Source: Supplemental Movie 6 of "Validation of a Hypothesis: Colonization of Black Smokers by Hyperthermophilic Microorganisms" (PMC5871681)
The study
The authors mix two heat-loving, flagellated Archaea, Pyrococcus furiosus and Methanocaldococcus villosus, with ground mineral material, including pieces of a real black smoker (deep-sea hydrothermal chimney), and use light and electron microscopy to study how cells interact with the solids.

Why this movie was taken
It is one of a set of live recordings of cells together with small solids. Here M. villosus was incubated about 2 h with autoclaved, finely ground black smoker material, then sealed in a flat glass capillary (inner height 100 µm) and filmed at its growth temperature, 80°C. Single-panel, unstained greyscale light microscopy (apparently phase contrast); no fluorescent marker. In the paper's phase-contrast images, irregular solids look very bright, other types grey to black. Analysed particles were about 3 to 20 µm. Final magnification 400-fold; the legend says this movie is a section of the screen with a further two-fold magnification. No scale bar or clock; frame interval not stated.

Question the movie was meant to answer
How do cells and small mineral particles behave in relation to each other at 80°C?

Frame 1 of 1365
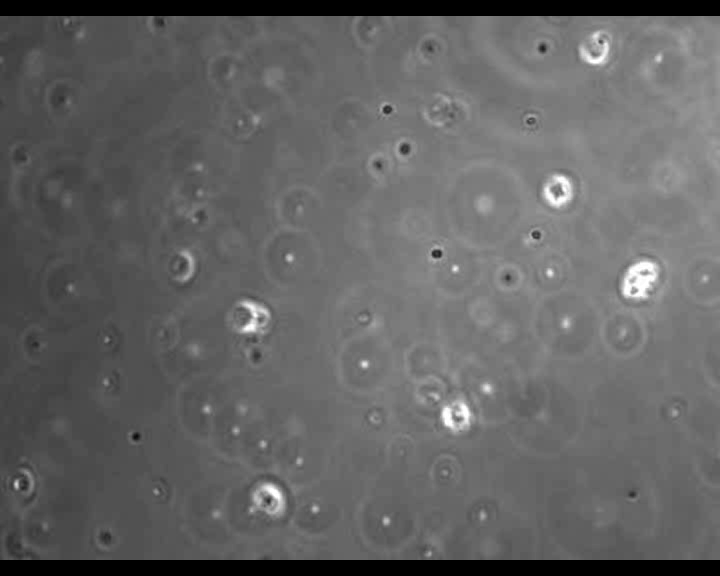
*Methanocaldococcus villosus* is a coccoid methanogen from hydrothermal vents that lives on H2 and CO2. Other work shows that its cells, about 1–2 µm across, carry dense tufts of archaella. These rotary, ATP-driven filaments, built on a type IV pilus-like plan, serve for swimming and for sticking to surfaces. At a vent this combination should let a cell search for chimney rock and then hold itself in the narrow zone where heat and reduced gas are available. The experiment supplies ground, autoclaved smoker and holds the cells at 80°C, so they should be able to power their archaella. It asks whether they ignore the grains, visit them, settle on them or move them.

After about 2 h together, most of the small bodies lie apart from the mineral. The compact dark dots are probably cells in focus, and many of the pale, ringed spots are probably cells at other depths of the 100 µm capillary, though fine mineral dust could look similar. The larger, very bright, irregular bodies are smoker grains. A few small bodies lie beside grains, but overlap in depth could mimic attachment. The archaella are too thin to see here, and one frame cannot tell swimming, drifting and anchored cells apart.

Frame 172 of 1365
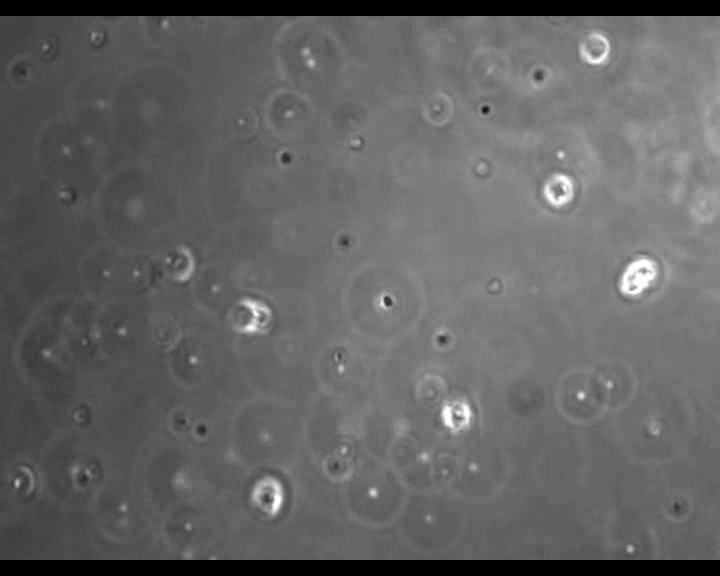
Two kinds of movement now separate. Many of the small bodies, both in-focus dark ones and pale out-of-focus ones, creep in the same direction, and several fade as they leave the focal plane. Shared motion like this points to slow flow, probably convection or settling, rather than each cell steering. Against that drift, other small bodies appear and vanish: roughly one in eight sightings of an in-focus dark body has no counterpart nearby three frames before or after. These are probably archaella-driven swimmers, which cross too fast to follow.

The smoker grains hold their places, so they are probably resting on or stuck to the glass. A small body lies against the lower edge of the largest grain in nearly every view from about frame 34 to 79, shifting along it from one end to the other before it leaves. This is longer than a chance pass and looks like a cell exploring the rock surface, as archaella would allow, although several cells taking turns would look alike. Others touch only briefly, and none remains at the end. The largest grain and the lower one change outline slightly, which could mean rocking in place; nothing here shows that cells cause it.

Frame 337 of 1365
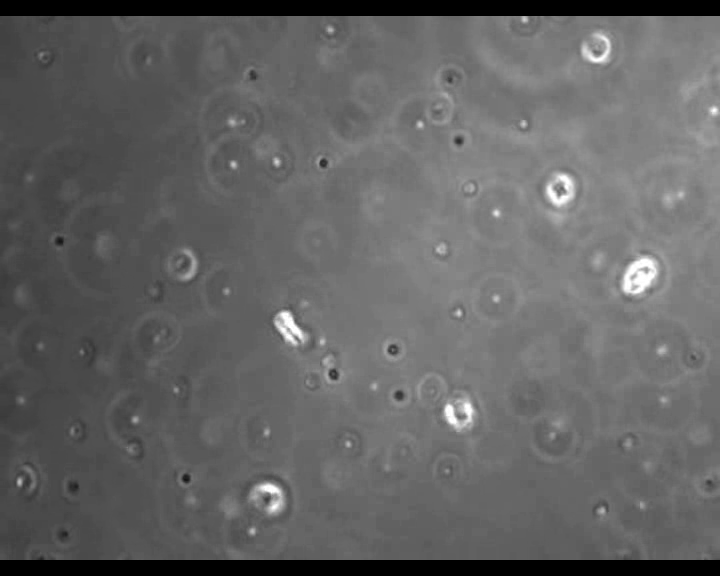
Smoker material is now moving, and slow drift alone does not explain it. A bright, grain-like body enters among the upper cells, crosses to the far side within about 50 frames, turning as it goes, and is gone by the end. It moves roughly opposite to the small bodies, which creep sideways and down far more slowly. One explanation is that attached cells, with their archaella still rotating, are hauling a loose grain; a faster current at another depth could also carry it.

The central grain, fixed until about frame 301, then comes loose. It first turns and edges about half its length one way, and from about frame 319 reverses, showing a narrow, rod-like profile as it shifts several cell widths toward the lower grains. That corrects my earlier view that all the grains are held to the glass, and the reversal within some 20 frames is hard to explain by a steady current. A cell-sized bump sits at the grain's leading end in several views from frame 319 to 331. It could be an attached cell or part of the mineral, so cells may have tugged the grain loose, or flow may have tipped a weakly held one. The lower grain rocks in place again, while its neighbours stay put, so any force is local.

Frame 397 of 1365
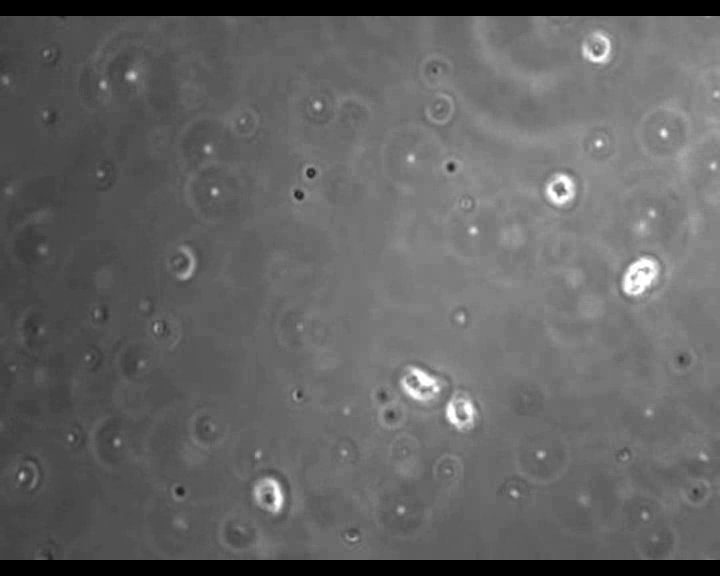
The loose smoker grain is being driven across the field, apparently by a local force. It travels about three and a half of its own lengths in about 50 frames and tumbles all the way, switching between narrow and broad faces almost every few frames. Both motions end together when it halts beside the neighbouring grain at about frame 388. Many surrounding small bodies hold still or creep slowly the opposite way sideways, so their shared drift cannot be carrying it, and slow flow would not spin a grain so fast. This strengthens the case for cell-driven transport: a few attached cells with rotating archaella would probably push off-centre, turning the grain as they move it. A faster current at its depth is still possible.

Small bodies lie close along its path, and a dark one touches its edge in outline around frame 357 but does not stay. A cell-sized bump does recur at the grain's leading end, around frame 367 and from 376 to 385, with a bright point there once it stops. This could be an attached cell, or a feature of the mineral. The stop probably reflects contact with the neighbour, which does not shift. The lower-left grain keeps rocking in place, as a tethered grain tugged by cells might.

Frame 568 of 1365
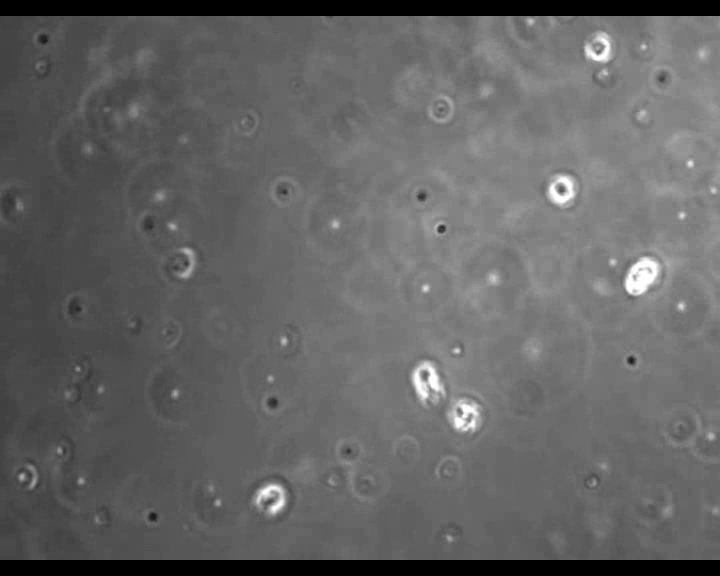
The transported grain has stopped travelling but not moving: it swings upright against its neighbour, slowly over about 90 to 140 frames, then tips partly back by frame 568. A net push has become mostly turning, as expected if the neighbour or the glass blocks its path while a few attached cells still rotate their archaella. The neighbour now turns from a narrow to a rounder face, so it is not as firmly held as I implied. The lower-left grain also keeps changing its tilt, while the right-hand grains hold steady.

Slow flow persists, with two in-focus dark bodies among the upper cells creeping along the shared drift. It could nudge a poorly held grain, and thermal rocking may contribute in hot, thin water, so cell-driven turning remains probable but unproven. Small bodies still come and go beside grains; one pale body simply drifts past the large right-hand grain out of focus. No coat of cells builds up.

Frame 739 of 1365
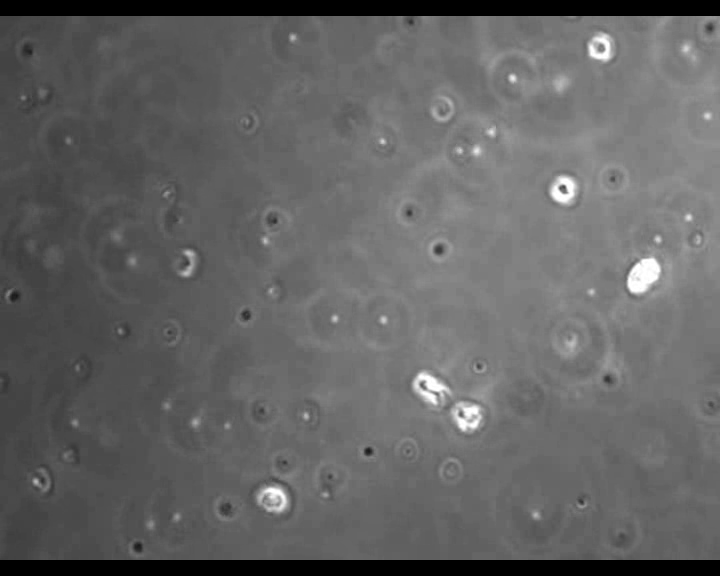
The grain pair has settled. The transported grain tips from near upright to diagonal by about frame 625, then holds that angle against its neighbour. If attached archaella drove the journey, they now produce little net torque, or contact with the neighbour and glass resists them; a grain simply finding a stable rest would look the same. The neighbour shifts briefly near frame 653 and returns, and the lower-left grain still rocks in place.

Unattached cells probably continue to make brief visits: a dark body sits at the upper right-hand grain's edge at frame 597, and others appear beside the large right-hand grain and the pair near frame 711, but none stays. Several small ringed bodies among the grains hold position throughout, so they are probably cells or mineral fines stuck to glass.

I treated the drift as too uniform: a small body above the pair creeps opposite to nearby dark cells, suggesting convective counterflow. Its slowness still makes flow a weak explanation for the grain's rapid transport.

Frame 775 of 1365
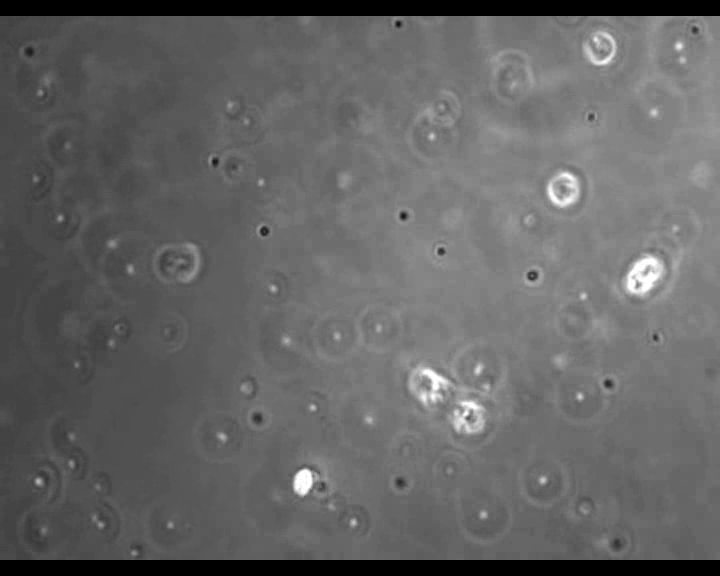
The lower-left smoker grain has worked loose. After rocking in place through about frame 757, it suddenly presents a compact, bright face by frame 763, then shifts steadily by about its own length toward the transported pair, flipping from upright to flat and back. Its hold on the glass has probably failed; attached cells with rotating archaella could have peeled it off and now turn it as they push, as I proposed for the first grain. Cells do approach: two dark bodies lie just above it at frame 745, and small bodies border it from frame 763. None can be followed riding with it, and some of those neighbours were already there as it moved toward them, so flow catching a freed grain remains possible.

The focal plane shifts by frame 775, so the broader look of the other grains is not rotation. They keep their places, which again points to a local force or to differences in how firmly each grain is held.

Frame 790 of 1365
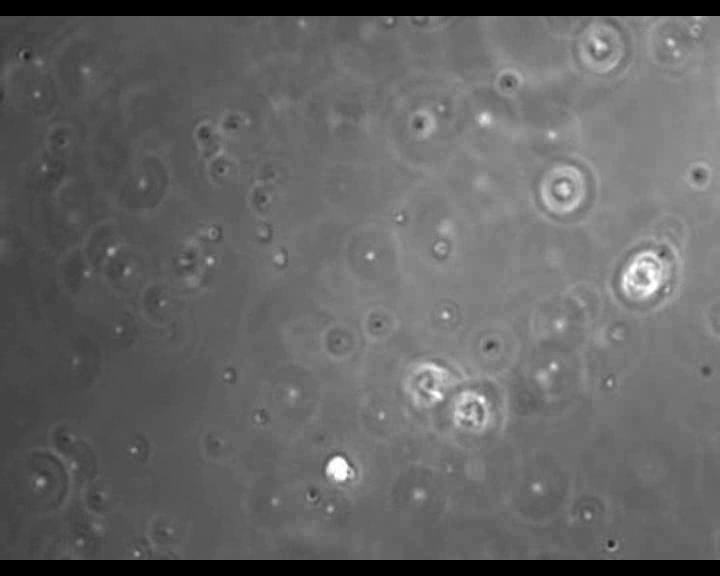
The freed smoker grain keeps travelling and tumbling, which suggests a sustained, off-centre force. It moves about its own length toward the pair, mostly sideways, turning from upright to flat by frame 777, tilting upright again by 780 and ending in a compact face. The dark body at its edge in frame 775 is not its driver: it stays almost in place, ends up below and then behind, and is left there by frame 790. A second cell-sized body does keep up. It lies against the leading edge in almost every view from frame 775 to 790 while the grain travels and turns, so it is the best candidate yet for an attached cell riding a grain, though it could be part of the mineral.

The pair and right-hand grains blur as focus shifts, yet the travelling grain stays bright and compact, so it has probably lifted to another depth. Faster flow there could carry it, but attached cells turning their archaella would also explain the repeated reorientation. The settled grains keep their places, with small bodies at the largest grain's edge at the end but still no cell coat.

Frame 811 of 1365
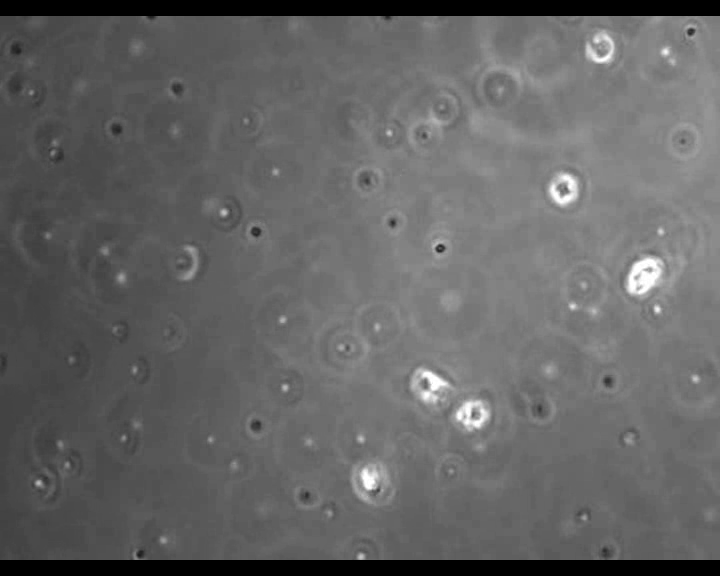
The freed smoker grain is still being driven toward the pair, more slowly now: it creeps about one of its own lengths, turning from a compact face to narrow and upright, then broader and narrow again. Such steady turning again suits an off-centre push, such as attached cells rotating their archaella, but flow at its depth remains possible. The two small bodies near the pair that hold still throughout have kept their places since the start, so they are probably stuck to the glass and say nothing about that flow. A dark speck at the grain's lower edge in frame 811 could be an attached cell, but I cannot follow it from frame to frame.

As focus returns to the settled grains by frame 811, the traveller becomes haloed, supporting my suggestion that it has lifted.

I understated how long cells may linger: dark bodies stay at the largest grain's upper edge from about frame 790 to 804, then go out of focus. They are probably adhering, though overlap in depth remains possible, and this grain does not move.

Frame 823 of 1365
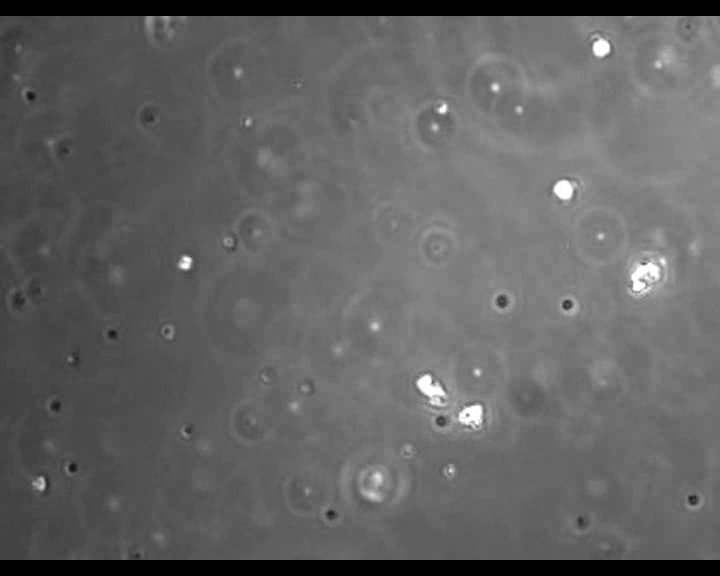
A free cell makes a short stop at settled smoker rock. A dark body appears at the pointed edge of the neighbour grain by frame 817, is still close at 819, and by 823 has moved a little away into the gap between the pair. Archaella could have tethered it briefly, though it may only have passed alongside; neither grain responds by moving.

The freed grain has almost stalled. It turns from a narrow, slanted face to a rounder one but advances only slightly, so any force on it is now mainly turning it, or is too weak to haul it. It defocuses while the settled grains sharpen, which supports its lying at a different depth.

With only glass-bound bodies to compare against, I cannot tell whether flow at that depth carries it, so cell-driven transport remains possible but unproven.

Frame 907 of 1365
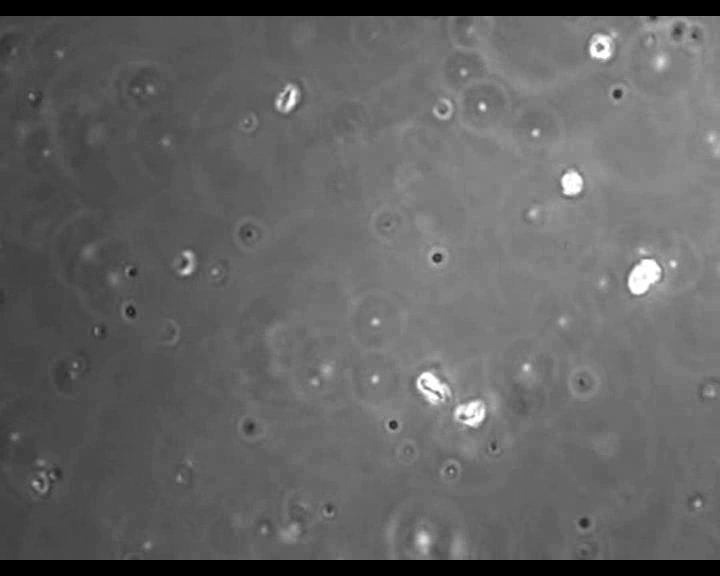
Shared flow now looks like a possible explanation for some smoker transport. A second bright, grain-like body enters at the upper left, travels two to three of its own lengths inward and downward while sharpening and changing profile, then halts by about frame 901. The freed grain, still blurred, moves smoothly in roughly the same direction, past the pair and away from it. Separate teams of attached cells would be unlikely to steer two distant grains alike; convection at their depth, opposed to the cells' usual drift, could. The abrupt stop after tumbling fits a steady current less well. Rotating archaella may still turn them, but I see no cell staying on either.

The dark body beside the pair creeps steadily away, opposite to the grains. Other work clocks *M. villosus* swimming at close to 500 body lengths per second [PMC4187195], so this one is probably drifting, and the tethered stop I proposed was probably just passage.

The middle right-hand grain shifts slightly by frame 907 while its neighbours stay put, so it may be loosening. Two bright points sit beside the largest grain from about frame 879, perhaps adhering cells or mineral fragments.

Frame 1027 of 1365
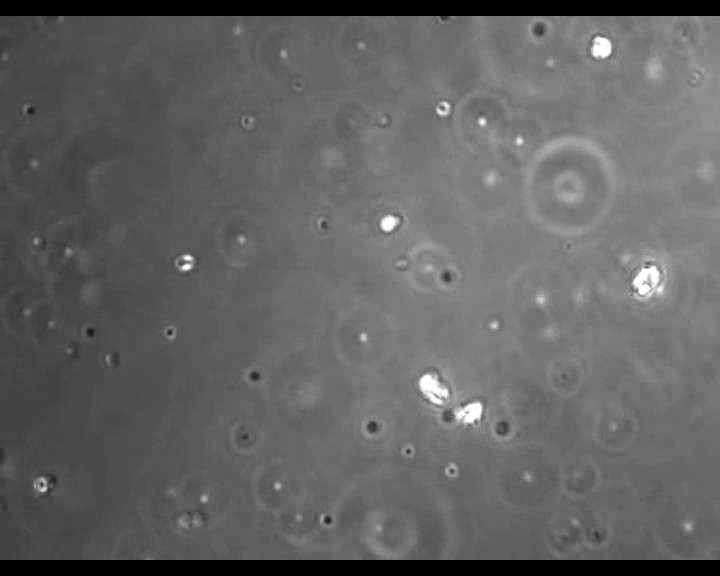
The middle right-hand smoker grain has come off its resting surface. It turns to a smaller face by frame 927, then from 947 gains an ever wider halo with almost no sideways movement, while its neighbours stay equally sharp until a focus change near 1007. It is therefore moving mainly in depth. Smoker mineral is denser than water, so rising would need archaellar thrust or an updraft; if it had clung to the upper glass, it may simply be sinking.

The upper-left grain stays paused until about frame 947, then travels about five of its own lengths toward the centre, tumbling. The freed lower-left grain, now a spreading blur, stops advancing and creeps sideways the opposite way. This weakens my last argument that one current steers both: their motions no longer match, so either local cell-driven forces or differing convection by depth remain possible.

A dark, probably unattached cell near the centre barely drifts as the tumbling grain approaches. Another dark body lies in the pair's gap at 1027, but contact is unproven.

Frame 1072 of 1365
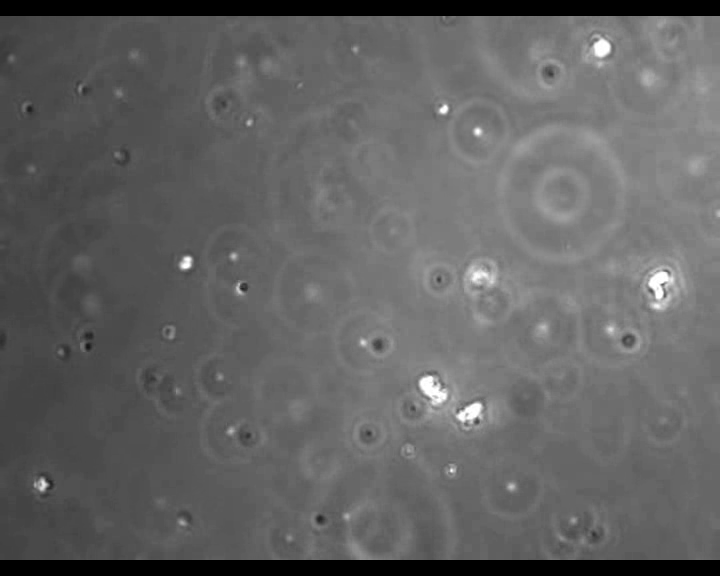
The travelling smoker grain may be carrying a cell. A dark, cell-sized spot lies against its side at frame 1033 and in most views from 1042 onward while the grain crosses the space above the pair at a nearly constant pace, covering three to four of its own lengths and blurring out of the focal plane from about frame 1049. A spot that travels with the grain could be an attached cell whose rotating archaella push it, or a recess in the mineral that looks dark when defocused. A different dark body touches the trailing edge at frame 1042 and is left behind. The dark, probably unattached cell beside the path barely moves as the grain passes, which favours a force on the grain over flow shared with that cell, but depth-specific convection could also do this as the grain rises or sinks.

The largest right-hand grain, which I had described as fixed, slides up to about half its width away from the others and changes outline, mostly by frame 1049, while the pair holds place. Its grip on the glass may be weakening. The neighbouring defocused grain's halo keeps widening, so it is still moving in depth.

The dark body in the pair's gap is gone by frame 1035, which fits passage or a brief visit. Dark spots begin to show along the lower edge of the pair's second grain from about frame 1036, possibly settling cells, possibly mineral edge brought into focus.

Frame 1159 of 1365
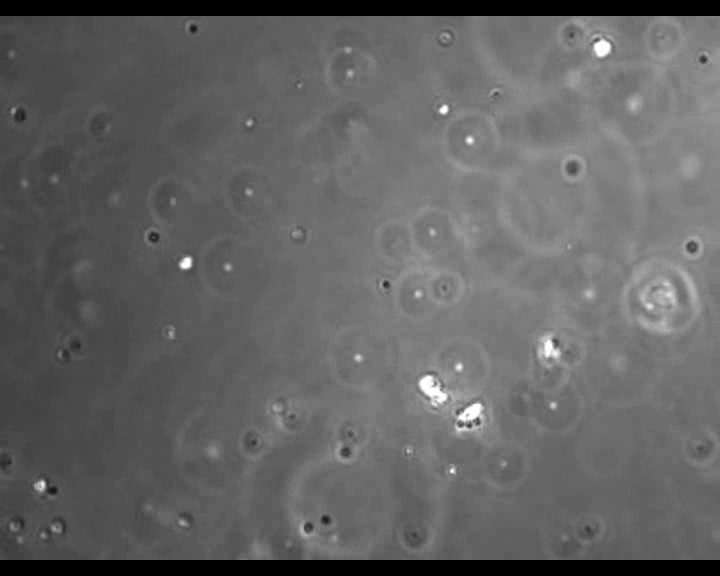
A sign of cells staying on smoker rock is a row of small dark bodies along the lower edge of the pair's second grain, complete by about frame 1087 and still there at 1159. Its round members are the size of free cells and built up over some 50 frames. They are probably adhering *M. villosus*, although mineral bumps could look similar: the same edge showed a dark rim when focus lay at this level before, around frames 830 to 870. This grain stays put, so attachment alone does not move it; it may be too firmly held.

A small body approaches the largest right-hand grain, reaches its lower edge by frame 1087 and stays close, shifting along the side until about 1108. It looks like a cell exploring or tethered to the rock. Directly afterwards, at frame 1111, the grain changes face, and it then leaves its plane, blurring into widening rings by 1159 while the pair stays sharp. The timing suits a pull from cells turning their archaella, but this grain was already loosening and may simply be sinking or carried by flow.

The traveller returns to focus by 1101 and slows beyond the pair. A dark, cell-sized spot stays against it in most views from frame 1090 to 1159, switching sides as the grain turns, so this is probably one body fixed to it: an attached cell, or a recess in the mineral. The freed lower-left grain, a large faint ring, now drifts sideways away from the pair.

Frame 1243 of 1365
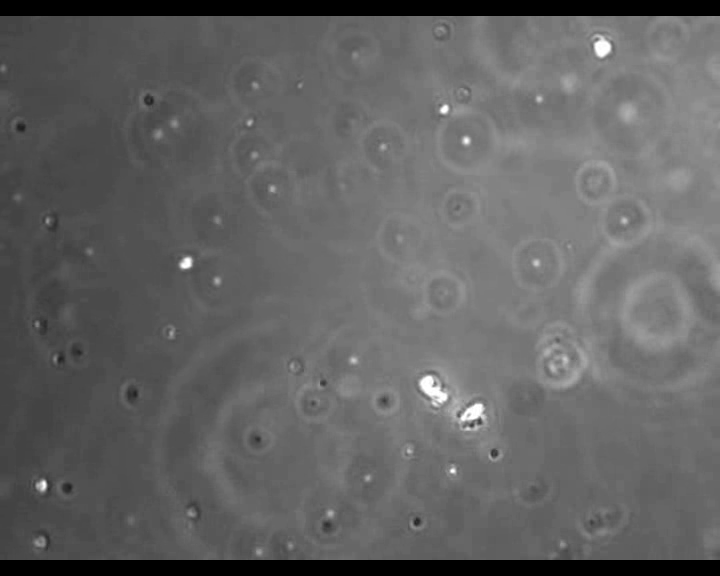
Three loose smoker grains are now away from the plane of the settled rock. The largest right-hand grain's rings widen steadily with little sideways travel. The traveller turns almost in place and loses its crisp outline from about frame 1187. The freed lower-left grain, visible only as large faint rings, drifts about two of its own lengths away from the pair. The pair stays sharp, so this is real displacement in depth. Simple sinking now looks less likely: at ordinary video rates, a compact mineral grain several micrometres across should fall through 100 µm of hot water within about a second or two. Something probably supports or lifts these grains. Attached cells rotating their archaella could, but a nearby, probably free cell also drifts slowly out of focus, so local convection may contribute.

The traveller is the better candidate for cell-driven motion, because the dark spot fixed to it lasts until about frame 1180, when defocus hides it. The dark bodies beside it at frames 1173 and 1229 are separate and do not turn with it.

The row of dark bodies persists under the pair's second grain, supporting lasting adhesion, or else mineral texture. Another small body hovers just below the row from about frame 1168, touches it at 1183 and has left by 1189, a brief visit beside cells that may be settled. The grain tilts only slightly, so it is probably held by the glass.

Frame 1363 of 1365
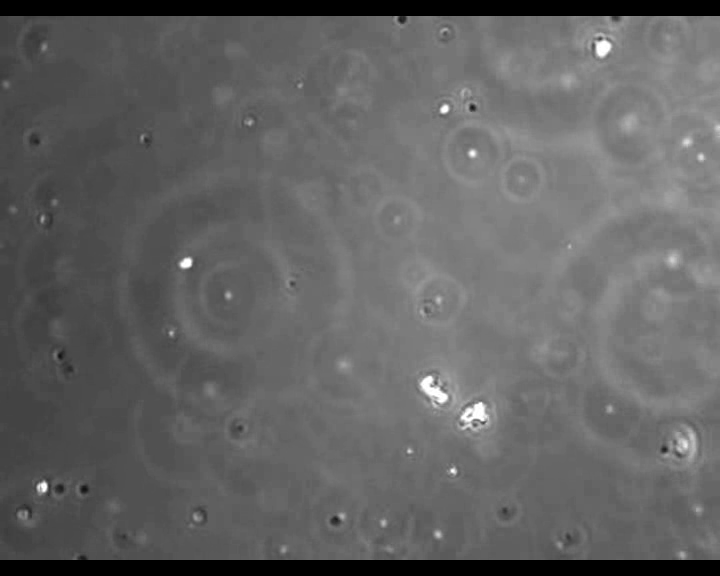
The loose smoker grains go their separate ways, so no single uniform current explains them. The traveller moves steadily away from the pair toward the lower right edge, covering about five of its own lengths while changing face. The freed lower-left grain, still strongly defocused, glides up past the left-hand cells by a similar distance, away from the traveller. The largest right-hand grain mainly keeps moving in depth, its rings still widening. Cells rotating archaella on each grain could do this; layered convection could too, and nearby pale bodies also drift in mixed directions. A dark body sits at the traveller's edge at frame 1363, but cannot be followed there as a rider.

I overstated the traveller's departure from focus: it sharpens by frame 1283, and a stationary ringed body had overlapped it.

The pair's second grain turns to a broader face by frame 1283 and holds it. The dark spots along its underside turn with it and merge into a wavy dark rim, as firmly adhering cells or mineral texture would. Even now most cells remain off the rock, with no coat visible.

